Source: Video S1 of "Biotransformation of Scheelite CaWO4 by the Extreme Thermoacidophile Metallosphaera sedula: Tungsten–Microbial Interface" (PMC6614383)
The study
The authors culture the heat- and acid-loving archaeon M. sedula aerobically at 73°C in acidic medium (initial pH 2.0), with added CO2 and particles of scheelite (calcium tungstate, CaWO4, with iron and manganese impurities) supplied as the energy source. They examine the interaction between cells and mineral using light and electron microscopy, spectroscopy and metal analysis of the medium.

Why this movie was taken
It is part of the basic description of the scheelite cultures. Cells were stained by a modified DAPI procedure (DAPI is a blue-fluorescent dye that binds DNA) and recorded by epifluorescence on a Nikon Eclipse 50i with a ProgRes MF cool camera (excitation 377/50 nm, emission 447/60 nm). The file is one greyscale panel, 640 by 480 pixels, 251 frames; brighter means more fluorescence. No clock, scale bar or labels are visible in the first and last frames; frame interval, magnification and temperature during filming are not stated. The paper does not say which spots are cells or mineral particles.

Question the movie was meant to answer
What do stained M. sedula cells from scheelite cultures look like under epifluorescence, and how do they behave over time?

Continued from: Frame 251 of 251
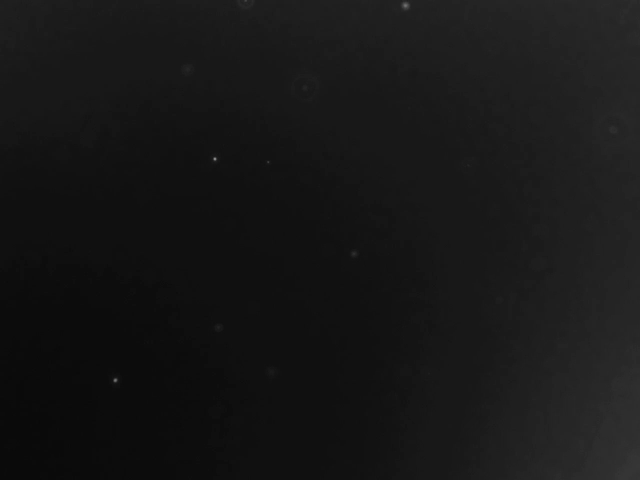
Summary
*M. sedula* is known from other work to make energy by oxidising metals with oxygen. DAPI shows only DNA, so the movie reports where stained bodies are and how they move. About a dozen compact bodies begin well dispersed (frame 1), and those that can be followed stay separate to frame 251. Bodies followed for nearly the whole movie advance roughly 10 to 15 body widths toward the top of the field, mostly with a smaller common sideways shift, on slow flow or specimen drift. The kymograph shows this drift as the steady track of the large bright body until it leaves near frame 47.

Each body adds its own random walk: single steps are unrelated between bodies, and, over short intervals, the spread of displacements grows roughly in proportion to time, as Brownian motion predicts. Bodies also change focus independently and return: the upper-right one between frames 94 and 105, the left-of-centre one between frames 173 and 251. Their total DAPI signal varies far less than their peak brightness, so the large changes are mainly focal. Background fluorescence falls by nearly half and the total signal of some bodies by up to about 30%, probably from bleaching or falling illumination.

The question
The movie answers the question partly. It clearly shows appearance: sparse, compact, DAPI-positive points that become rings or discs out of focus, without large aggregates (frames 1, 54, 105, 170 and 251). Round points fit single cocci, but dye-binding grains or debris remain possible; in other *M. sedula* cultures, mineral particles of similar size and round shape hampered cell counts (PMC5640722). Internal structure is not resolved.

It also shows behaviour under these conditions: free suspension, Brownian wandering and shared drift (frames 1–9, 54–105 and 220–251), with no directed swimming, lasting association or division. The authors call this "wiggling"; nothing in the movement requires living cells. It does not show whether the bodies are alive, oxidising metals or motile at 73°C, nor how cells contact scheelite. Without timing or scale, speeds cannot be calculated.

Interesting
1. Some bodies stay much dimmer than others even at sharp focus: the left-of-centre body's neighbour carries only about one-sixth of its signal when both are sharp (frame 251). I am fairly sure of the difference, but not its cause. In related *Sulfolobus*, newly divided cells hold one genome copy and more than two is unusual (PMC7372223), so a larger difference would suggest poor staining, clumps, DNA-bearing vesicles or debris. Unsaturated focal stacks, flow cytometry, and a membrane dye or FISH probe could distinguish these.

2. Visible bodies remain unattached in a sample from a mineral culture. Some cells may use dissolved metals or detach between mineral contacts, but sampling could have left grains and attached cells behind. This is tentative; counting planktonic and mineral-bound cells over growth, with cells separated from scheelite by a membrane, would test it.

3. No body swims, although *M. sedula* genomes carry archaellum genes (PMC7325606). Over the whole movie broad, defocused bodies tend to advance less than sharp ones; slower flow near glass could explain this lag, but random spread is similar in size. Even in *Sulfolobus* filmed at 75°C, movement in suspension was hard to separate from convection (PMC8383144). Filming live cells on a 73°C stage beside killed cells and inert beads would separate motility from diffusion and flow.

